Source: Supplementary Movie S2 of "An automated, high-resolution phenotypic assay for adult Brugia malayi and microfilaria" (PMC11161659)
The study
The authors write a MATLAB program, BrugiaTracker, that measures body shape and movement of the parasitic filarial worm Brugia malayi in recorded videos, both adults (with or without anthelmintic drugs) and larval microfilariae.

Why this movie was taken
It is one of five example outputs (S1 to S5) for microfilariae. One microfilaria, released from the excised head of an infected Aedes aegypti mosquito onto an agarose-coated glass slide, is filmed without drug. Single panel, no fluorescent marker; the coloured lines are drawn by the software. The cyan-green outline is the detected worm boundary, the yellow line the midline skeleton (built from 74 key points), the blue circle the head and the red circle the tail, as assigned by the program. Frame interval and scale are not given for the microfilaria movies, and no clock or scale bar is shown; about half of the 945 frames in the file are duplicates.

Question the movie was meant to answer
How does the body of a microfilaria change shape and position over time, and how well do the drawn outline, midline and head and tail marks follow it?

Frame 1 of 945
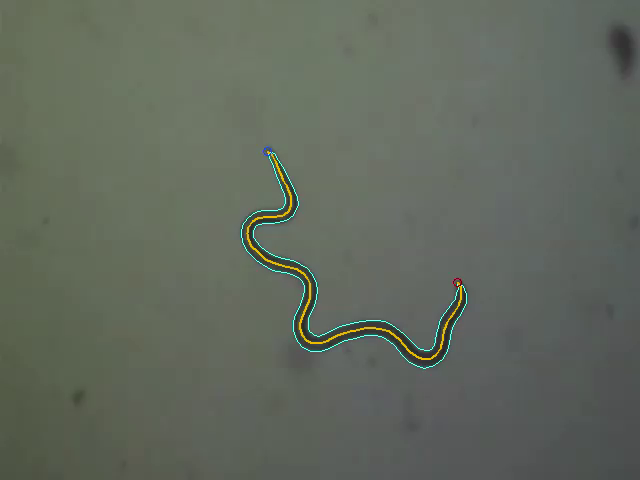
The animal is one larval *Brugia malayi*, a filarial nematode that the authors call a microfilaria, although larvae recovered from a mosquito's dissected head are usually the later, infective third stage (PMC7789620). In nematodes generally, longitudinal muscle lies beneath a flexible cuticle and there is no circular body-wall muscle. Muscle shortens on one side while the opposite side relaxes, with acetylcholine exciting and GABA inhibiting (in *C. elegans*, PMC7986531), and the pressurised body and elastic cuticle turn this into bending. Bends passed along the body produce thrust if the surface gives enough grip. With no drug present, the movie probes this neuromuscular system's normal output through the changing midline and body position.

The larva is now held in about six alternating bends, so the contracted side probably switches repeatedly along its length. The bends are uneven: tight turns lie near the marked head, in mid-body and again close to the marked tail, with a broader arch just ahead of the last one. One frame cannot show whether they are travelling or which way the larva is going. The outline and midline follow the body well, without self-crossing. The end marked as head tapers long and finely, whereas the marked tail stays thick almost to its tip. Because microfilariae typically have a blunt head and tapered tail, the labels may be reversed; movement may help test this.

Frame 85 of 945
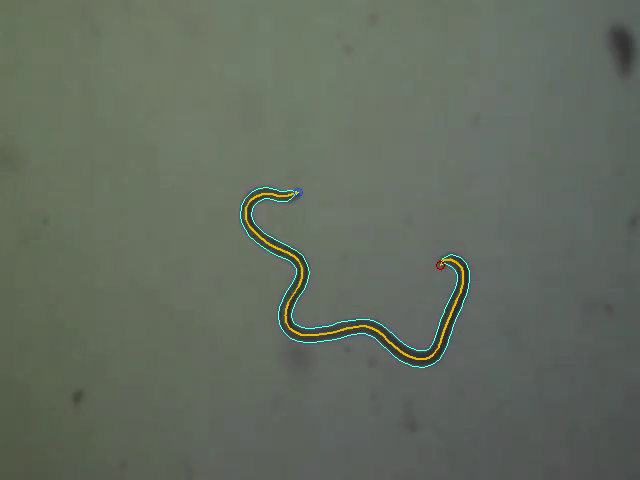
The larva is crawling with its marked tail in front, apart from one short reversal. At first the reach beyond the nearest deep turn lengthens at that end and shortens at the marked head by a similar amount, roughly a tenth of body length. The main bends stay nearly in place, drifting only slightly, so the body threads through them. Relative to the body, the contraction pattern therefore runs from marked tail to marked head, giving thrust the opposite way; about four-fifths of the wave's travel becomes forward progress. Past mid-interval (about frames 57–79) the bends run the other way by 2–4% of body length and the body backs along its track by about the same amount, before forward crawling resumes.

The leading tip swings to one side, flips to the other, then curls back, while the trailing end mostly follows the existing curve. This suggests that motor drive alternates fastest at the front, as in the head searching of other nematodes. Not every swing becomes a deep travelling bend, since the bend made by the flip flattens out. Together with the blunter leading end, this strengthens the case that the labels are reversed, though backward crawling remains possible. The program keeps both labels on the same ends, and its midline follows the changing posture well.

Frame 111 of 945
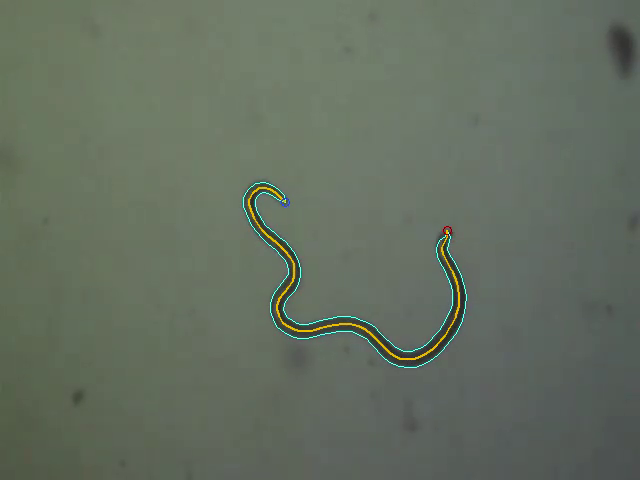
The larva keeps crawling with its marked tail in front, and a new bend is starting there. The leading tip first curls slightly tighter, then opens, swings through most quickly near the middle of the interval and ends bent to the opposite side. Muscle drive at the tip has therefore probably switched sides. The earlier curl passes back from the tip and merges with the deep turn behind it, which bends the same way; the straight stretch between them becomes one broad arch. Merging of this kind helps explain the uneven bends.

The reach ahead of the deep turn lengthens and the trailing hook shortens, but by only a few percent of body length. The mid-body bends drift backward over the surface, so part of the wave is probably lost to slip on the agarose.

The labels stay put and the midline follows the reversal. The leading tip's outline now looks pinched, however, so its bluntness is weaker evidence for reversed labels than I suggested; the bends starting there still favour it being the head.

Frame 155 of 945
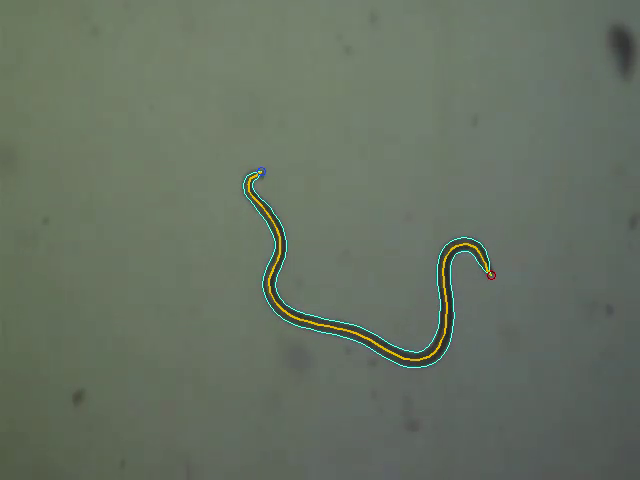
The bend that was starting at the marked tail has become the larva's leading deep turn, as expected if that end is generating the crawling wave. The tip swings across early, curls into a hook, and by the end begins to open again, so muscle drive there is probably changing sides once more. The hook's crest moves little over the agarose while more body passes into it, and the trailing hook shortens as the marked head is drawn round it.

Grip is uneven. The two leading turns hold their places, but the shallow mid-body bend flattens almost completely and the rear bends slide backward by about 5–6% of body length. Opposing muscles in that mid-body stretch are probably closer to balance. The body there straightens, which takes up part of the front's progress: the front gains about 7–8% of body length along its track, the rear only about half of that.

The labels stay on the same ends, but early in the hook dark body lies outside the outline, which cuts the corner at the leading tip. Both outlined tips now look tapered, so shape cannot settle which is the head; movement still favours reversed labels.

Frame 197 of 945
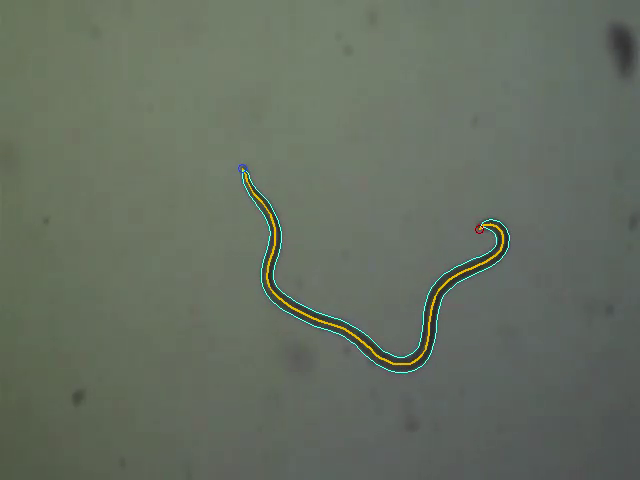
The larva switches muscle drive at its marked tail, as the opening hook suggested, and starts the next bend of its crawling wave. The tip swings across the body axis in the first half of the interval, then curls steadily into a tight hook on the opposite side. The old hook opens into a broad turn farther back, roughly 15% of body length nearer the marked head relative to the leading tip. This again fits contraction passing backward from that end.

Behind the old hook the wave nearly stands still relative to the body for about three quarters of the interval, then moves on by 2–4% of body length. Little ground is won: the front gains about 5% of body length along its track, the rear under 1%. The old hook slides backward over the agarose by about 10%, and the deepest turn drifts the same way, mostly late, so grip is lost at the front too. The hook at the marked head unfolds and its tip swings outward, probably as muscle on its inner side relaxes.

The labels stay put and the midline follows the folded tip, but the marked tail still behaves as the leading end.

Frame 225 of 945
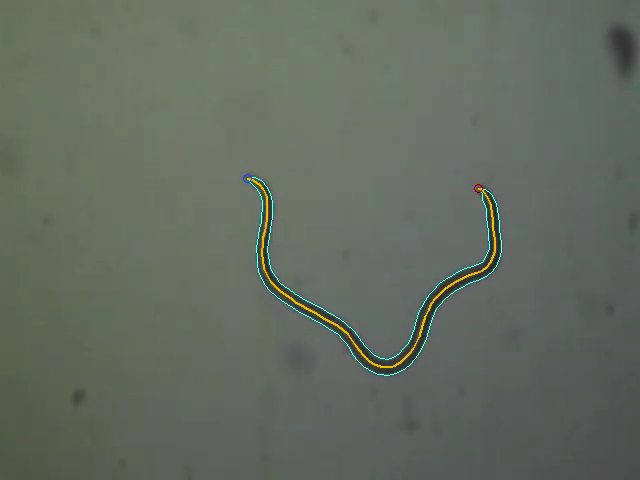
The larva's leading tip (marked tail) briefly reverses its muscle drive, then cancels the reversal, so this half-cycle adds no new deep bend. The hook unrolls, the tip passes straight and bends slightly to the opposite side, then the stretch straightens and the tip curls back the original way. This repeats the early flip that flattened, and probably represents head searching laid over the slower crawling rhythm.

The crawling wave continues behind it. The crest of the unrolled hook now sits about 11% of body length farther from the leading tip, the deepest turn about 7%. At the marked head the last two bends come 5–8% closer to the end, curling that tip again; the wave reaching it explains this without separate searching there.

Thrust remains weak: these bends slide backward over the agarose by roughly 2–6% of body length, while the trailing tip advances only about 2%. The labels hold and the midline tracks both curls.

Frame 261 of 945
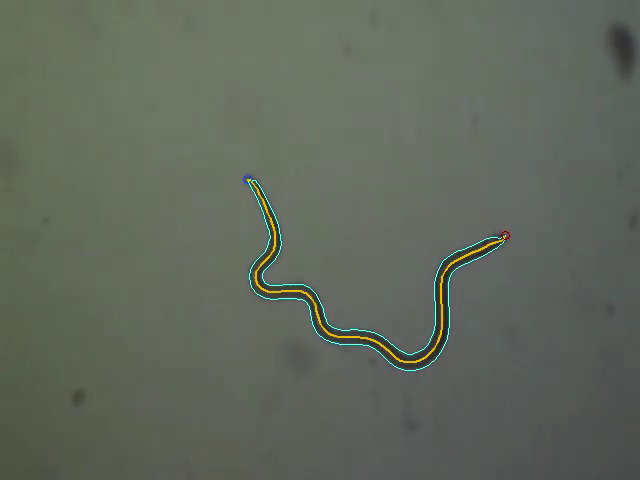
The larva reverses its crawling wave: bends now run from the marked head toward the marked tail, and most of the body backs along its own track. The two turns nearest the marked tail shift about 10–14% of body length closer to that tip. The tip is drawn back along its old curve, then swings outward as its last bend runs off the end. Nematodes generally reverse by switching motor circuits, so that is probably happening here.

The marked head barely advances. It straightens while its first bend moves inward, and the nearly straight stretch behind folds into tight new bends. These may be active contractions, compression against a gripping end, or both. The forward-lying turns also slip about 5% of body length toward the marked tail.

Because this larva crawls both ways, direction is weaker evidence for reversed labels than I argued; the earlier tip searching remains suggestive. The labels stay put and the midline follows the new folds.

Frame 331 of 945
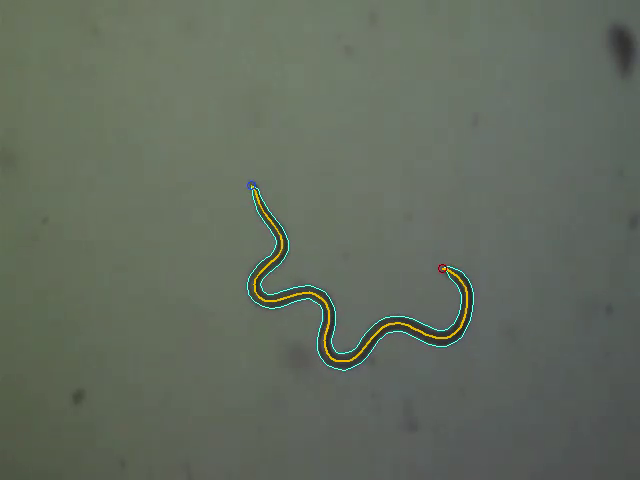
The larva completes its reversal, then turns the wave round and begins crawling with its marked tail in front again. For about the first three quarters, bends keep running toward the marked tail: the deep turn moves roughly 20% of body length closer to that tip, and the bend beyond it runs off the end. The marked head barely advances while mid-body bends deepen, so the reversal mostly folds the larva and shortens its span, rather than moving it along.

Near frame 313 every main bend changes direction, and by the end each lies 2–3% of body length closer to the marked head, which is drawn in by about 2%. The marked tail straightens, curls to its other side, and this curl broadens backward toward the deep turn, which weakens. Motor drive has probably returned to the earlier pattern, again starting at the marked tail; this modestly supports reversed labels.

The labels and midline follow the folding, but dark body briefly lies outside the outline at the marked tail, around the bend that runs off the end. Its drawn taper is therefore partly a tracking error, and that end may be blunter than I judged.

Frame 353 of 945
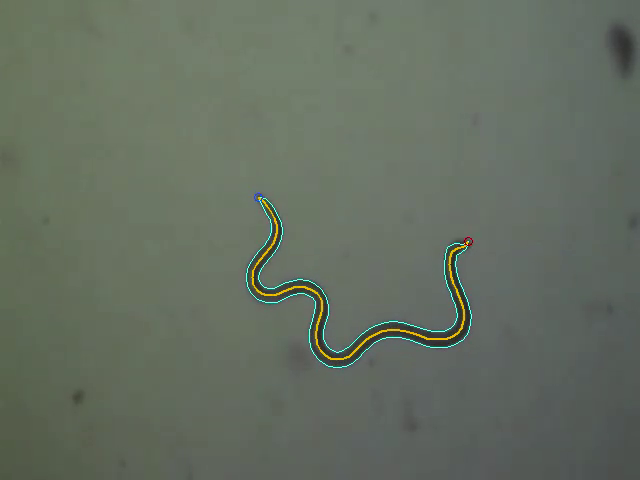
The larva keeps up its resumed crawl with the marked tail in front, now through well-held bends. Relative to the body, the main bends all move about 5% of body length closer to the marked head. That end is drawn in along its own track by about 3%. The turns themselves slip only about 1–2% over the agarose, so the larva turns more than four-fifths of this wave's travel into progress, better than in the earlier slipping bouts.

The leading tip holds its curl at first, then opens, swings through fastest in mid-interval and bends sharply to the opposite side. Muscle drive there has probably switched sides, adding a new bend behind which the old curl becomes a tighter corner. The trailing end shows no such independent swing, again modestly favouring reversed labels.

The labels stay put and the midline follows the swing, but a dark patch lies just outside the outline at the marked tail, so the tip's exact angle and taper are uncertain.

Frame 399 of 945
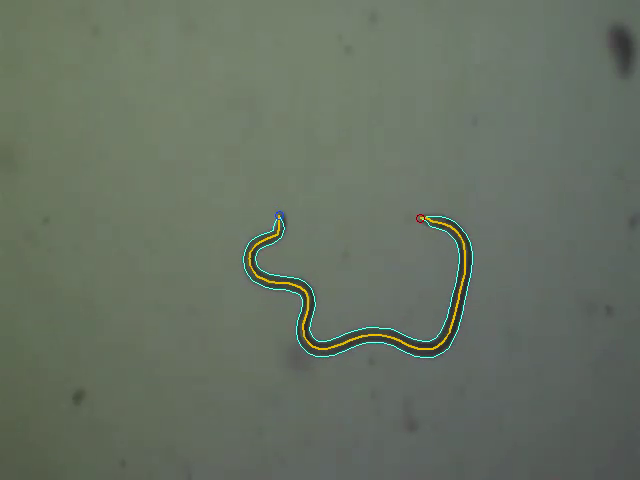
The larva keeps crawling with its marked tail in front, but most of one half-cycle of its wave is lost. The sharp bend started at the leading tip first rounds out as it moves back. The tip then swings rapidly through straight and curls the other way, more slowly, for the rest of the interval. Muscle drive has probably switched sides before that bend was established. The bend flattens between two turns of the same sense, leaving a long, almost straight stretch, so my earlier "new bend" was short-lived.

The deep turn behind now lies about 12% of body length farther from the leading tip. Behind it, bends slide backward over the agarose by about 3–5% of body length, so grip is poorer than in the last bout. The marked head is still drawn in along its curve by roughly 6%, and its last bend runs toward the end, straightening the tip late.

Labels stay put and the midline follows both ends; active searching at the marked tail still modestly favours reversed labels.

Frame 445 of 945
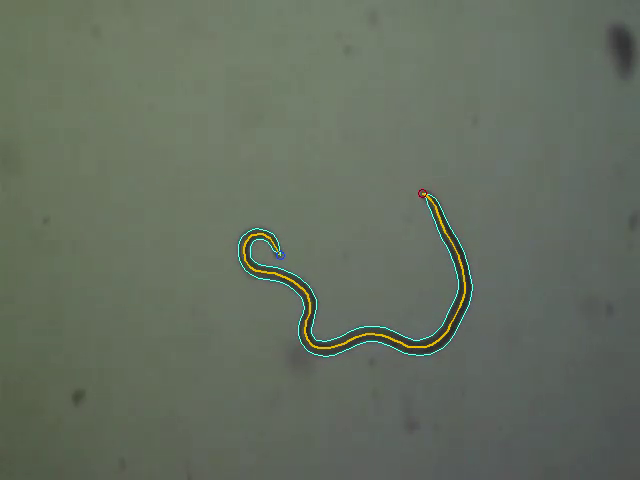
The larva's crawl stalls because its wave runs forward, then briefly backward. At its leading tip (marked tail) it again starts a new half-cycle and abandons it. The old curl opens, the tip swings quickly through straight and is fully hooked to the other side past mid-interval, then unrolls and leans back the original way. Muscle drive there has probably switched sides twice, as in the earlier cancelled swing. The old curl still travels back about 13% of body length, but as a broad, weak arch that slides over the agarose and gives little thrust.

Until the hook is complete, the body bends move 2–6% of body length closer to the marked head, and the middle ones slide back and flatten. As the hook unrolls, the middle and forward bends run 2–4% toward the marked tail and the body backs by about 1%, so mid-body gains almost nothing overall. A short switch of the motor pattern or recoil from the unrolling hook could cause this.

The marked head's last small bend runs off the end and its tip curls inward. It curls only while the forward wave is arriving and stops when the wave turns, so passive following plus that wave is enough to explain it. The labels hold, but the outline cuts inside the hooked leading tip, leaving dark body outside.

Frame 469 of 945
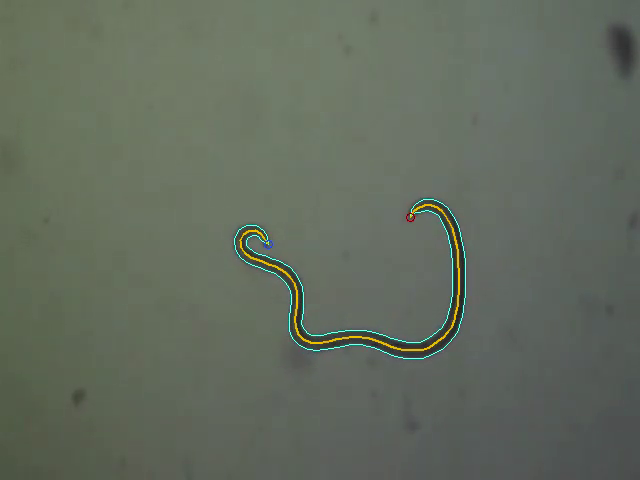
The larva recovers from its stall and crawls again with its marked tail in front. Relative to the body, the main bends move about 4–6% of body length closer to the marked head, and that end is drawn around its hook by roughly 3%. The bends also slide back over the agarose by about 1–3%, so part of the thrust is still lost.

The leading tip bends first, then its curl deepens and broadens backward. It curls to the same side as the deep turn, so muscle drive has probably returned to that side after the abandoned opposite swing. The broad arch between them straightens as its curvature merges into the deep turn. Two successive bends to one side could steer the track that way, as biased head bending does in *C. elegans*.

The marked head's hook shortens and tightens as the wave reaches it, so local contraction is not needed there. The labels hold and the midline follows both curls.

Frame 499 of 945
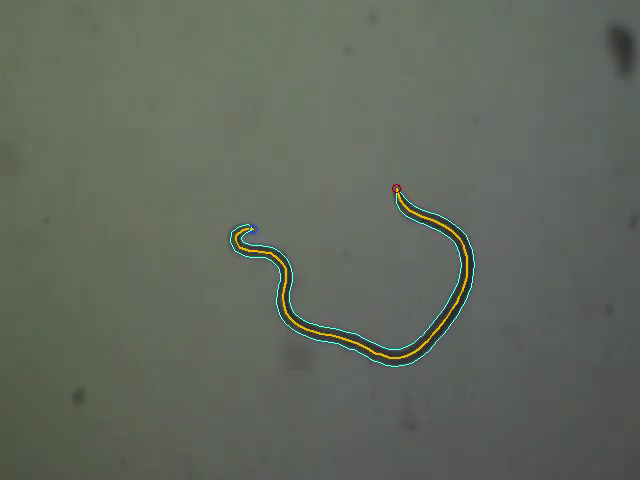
The larva keeps crawling with its marked tail in front and carries its last bend backward as it starts another on the opposite side. The leading curl opens gradually until the tip is almost straight, then the tip bends outward late in the interval. Muscle drive has probably switched sides there, though earlier swings like this were cancelled.

Unlike those abandoned bends, the old curl survives as a firm turn. It now lies about 14% of body length farther from the leading tip, and the deep turn behind it about 9%. Most of this motion slides over the agarose, by about 11% and 6%, so much of the wave again gives little thrust. The shallow opposing bend behind the deep turn nearly vanishes, probably because its opposing muscles are closer to balance.

Toward the rear, bends move about 3–7% closer to the marked head, which is drawn around its hook by roughly 4%. The hook stays nearly in place and shortens without swinging, consistent with passive following plus the arriving wave. The labels hold and the midline follows the tip's switch.

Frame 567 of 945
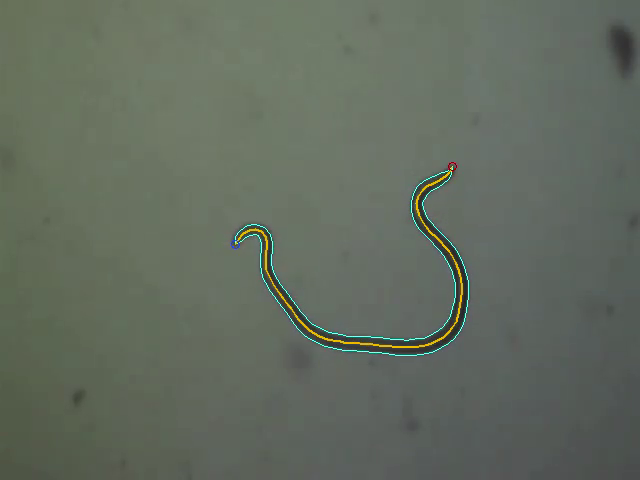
The larva keeps crawling with its marked tail in front, and only its second try at the next half-cycle produces a firm bend. The outward bend seen starting at the leading tip soon weakens and fades, so that start was another search swing. The tip leans back the original way, pauses, then swings across quickly late in the interval and hooks. By the end the hook opens into a broader turn slightly farther from the tip. Muscle drive has probably switched sides again, this time long enough for the bend to pass backward.

The two older turns now lie roughly 20% of body length farther from the leading tip, but most of that is sliding over the agarose: the body gains only about 4–5% along its track, so thrust remains weak. The rear turn flattens. At the marked head the old hook runs off the end and the next, opposite bend replaces it, so the arriving wave explains that tip's outward swing and new curl.

The repeated swings at the marked tail modestly favour reversed labels. Both labels hold and the midline follows these changes.

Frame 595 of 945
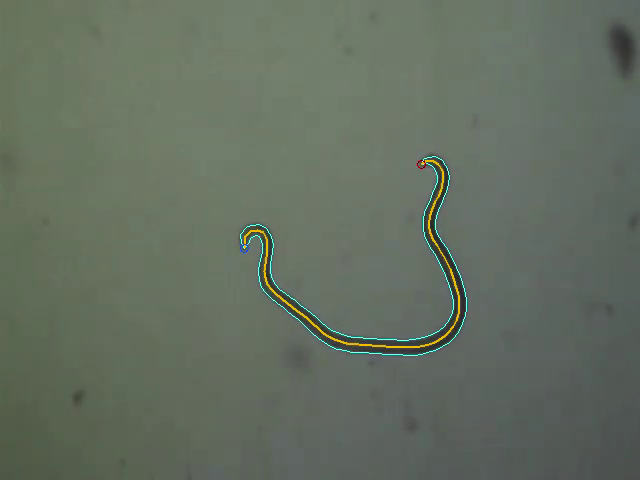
The larva starts its next half-cycle at the marked tail, but the front and rear of its body now seem out of step. The leading tip swings quickly through straight to the opposite side, pauses as a hook, then curls tighter late on, probably because muscle drive has switched sides. The bend behind it survives, though shallower, and lies about 7% of body length farther from the tip. Nearly all of that is backward sliding over the agarose, so it gives little thrust.

Toward the rear, two shallow bends shift late by about 2–5% of body length away from the marked head, against the front wave, and the rear one sharpens. This could be the beginning of a reversal, or local straightening and compression without a travelling wave.

The marked head's hook tightens almost in place. With no wave clearly arriving from behind, local contraction probably contributes, which weakens tip activity as evidence for reversed labels. The labels hold and the midline follows both hooks.

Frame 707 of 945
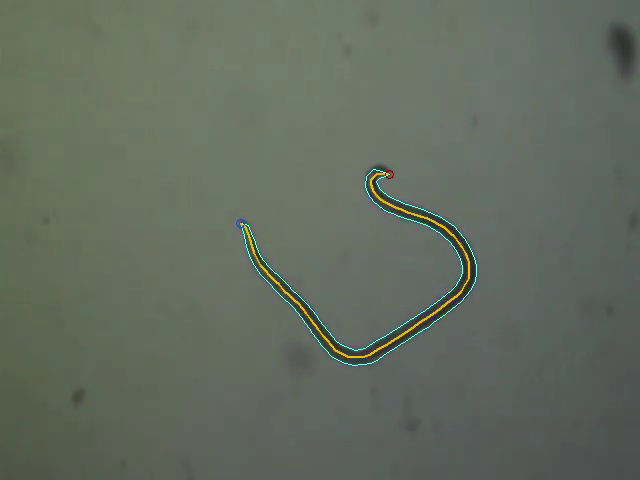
The larva makes no reversal: the hook begun at its marked tail passes backward as the next bend of the crawling wave. The hook tightens, then broadens into the leading turn. That turn and the deep turn ahead of it in the wave each move roughly 25% of body length farther from the leading tip, mostly early on. The bend between them flattens, leaving two same-sided turns that fold the body into a deep C. Most of this travel slides over the agarose, and the marked head is not drawn in, so there is little thrust.

The leading tip swings outward, returns, then swings out again and hooks, probably another cancelled search swing before muscle drive switches sides more firmly. The marked head's hook tightens, then unfolds without such repeated swings, modestly favouring reversed labels.

The labels hold, but part of the tight curl at the marked head, and later at the marked tail, lies outside the outline, so the drawn tips are unreliable there.

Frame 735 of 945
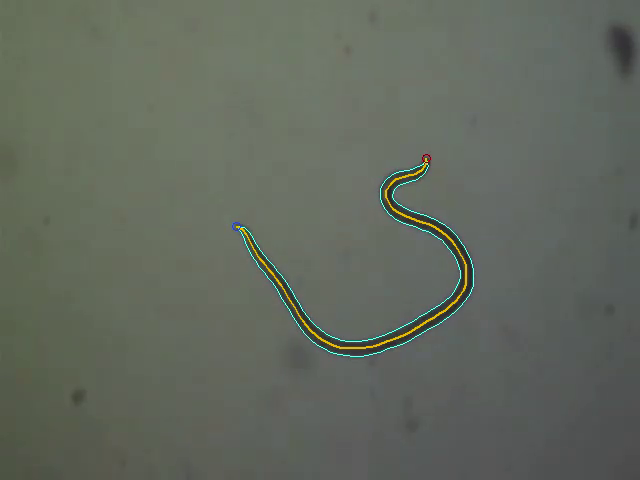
The larva carries its leading hook backward as a firm bend and starts the next one on the opposite side at the marked tail. The tip first curls tighter, holds the hook through mid-interval, then opens quickly and bends outward at the end. Muscle drive has probably switched sides again, though many such swings were later cancelled. The hook becomes an open turn roughly 7% of body length farther from the tip.

The wave also continues behind it: the two turns of the deep C move about 4–6% closer to the marked head, and the rear one broadens. Less than half of this becomes progress. The front gains about 4% and mid-body about 2% of body length along the track, but the rear body takes that up by curving and straightening, so the marked head stays almost where it was. The leading turn slides backward over the agarose by about 4%. The rear body straightens without independent swings, again modestly favouring reversed labels.

The labels hold, but the outline cuts off the tight curl early and recovers it by mid-interval. The early pinched tip is therefore a tracking error.

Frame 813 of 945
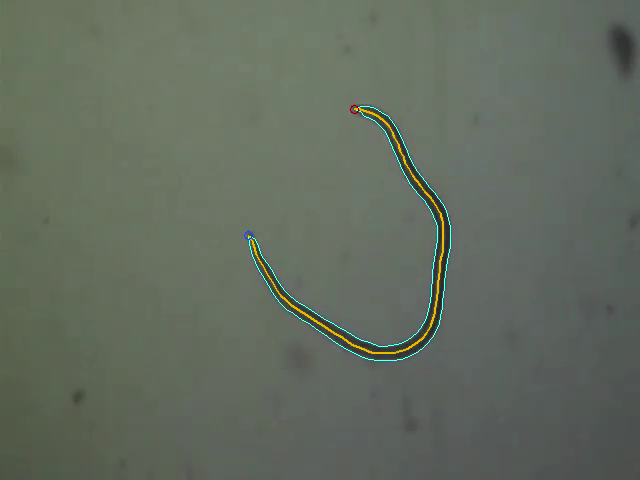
The larva keeps crawling with its marked tail in front, and this time the outward bend at that tip is not cancelled. It hooks, then passes backward as a firm turn, ending about 30% of body length from the tip. The tip then swings quickly to the other side and hooks past mid-interval, but soon opens and leans back, nearly erasing that bend. Muscle drive has probably switched sides and back, as in earlier search swings.

Behind it, the old leading hook flattens almost completely, leaving two same-sided turns. The deep turn moves roughly 20% of body length farther from the leading tip and the rear turn about 15%. Most of this slides over the agarose, so the marked head is drawn in by only about 3%. That end curls slightly as the rear turn nears it, with no swings of its own, again modestly favouring reversed labels.

The labels hold and the midline follows both swings.

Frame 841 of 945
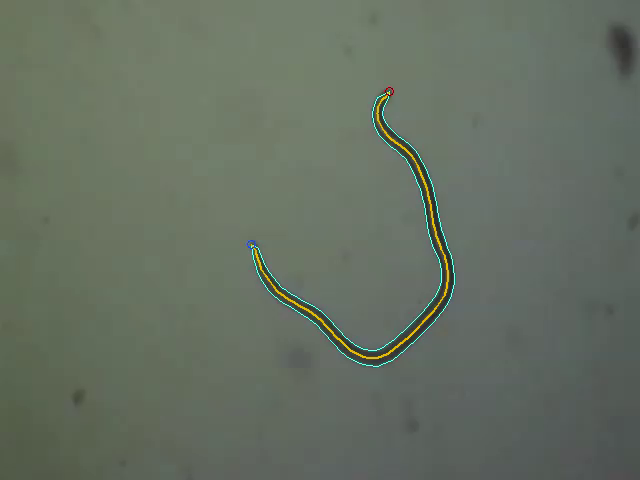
The larva keeps crawling with its marked tail in front, and the swing cancelled in the last interval now succeeds on the next try. The leading tip first curls a little tighter to the original side and holds there, then swings rapidly through straight after mid-interval and forms a hook on the opposite side. Muscle drive there has probably switched sides, though whether this bend lasts is not yet clear. The old curl survives as a shallow bend roughly 13% of body length farther back.

The two larger turns behind also move farther from the leading tip, the forward one by about 15% of body length and the deeper one by about 8%. Nearly all of this slides over the agarose, so the body gains less than 2% and the marked head is drawn in by about the same. The stretch between the turns straightens and a slight opposing bend appears behind the rear one, consistent with the wave reaching the rear body.

The marked head follows without swinging, again modestly favouring reversed labels. The labels hold and the midline follows the new hook.

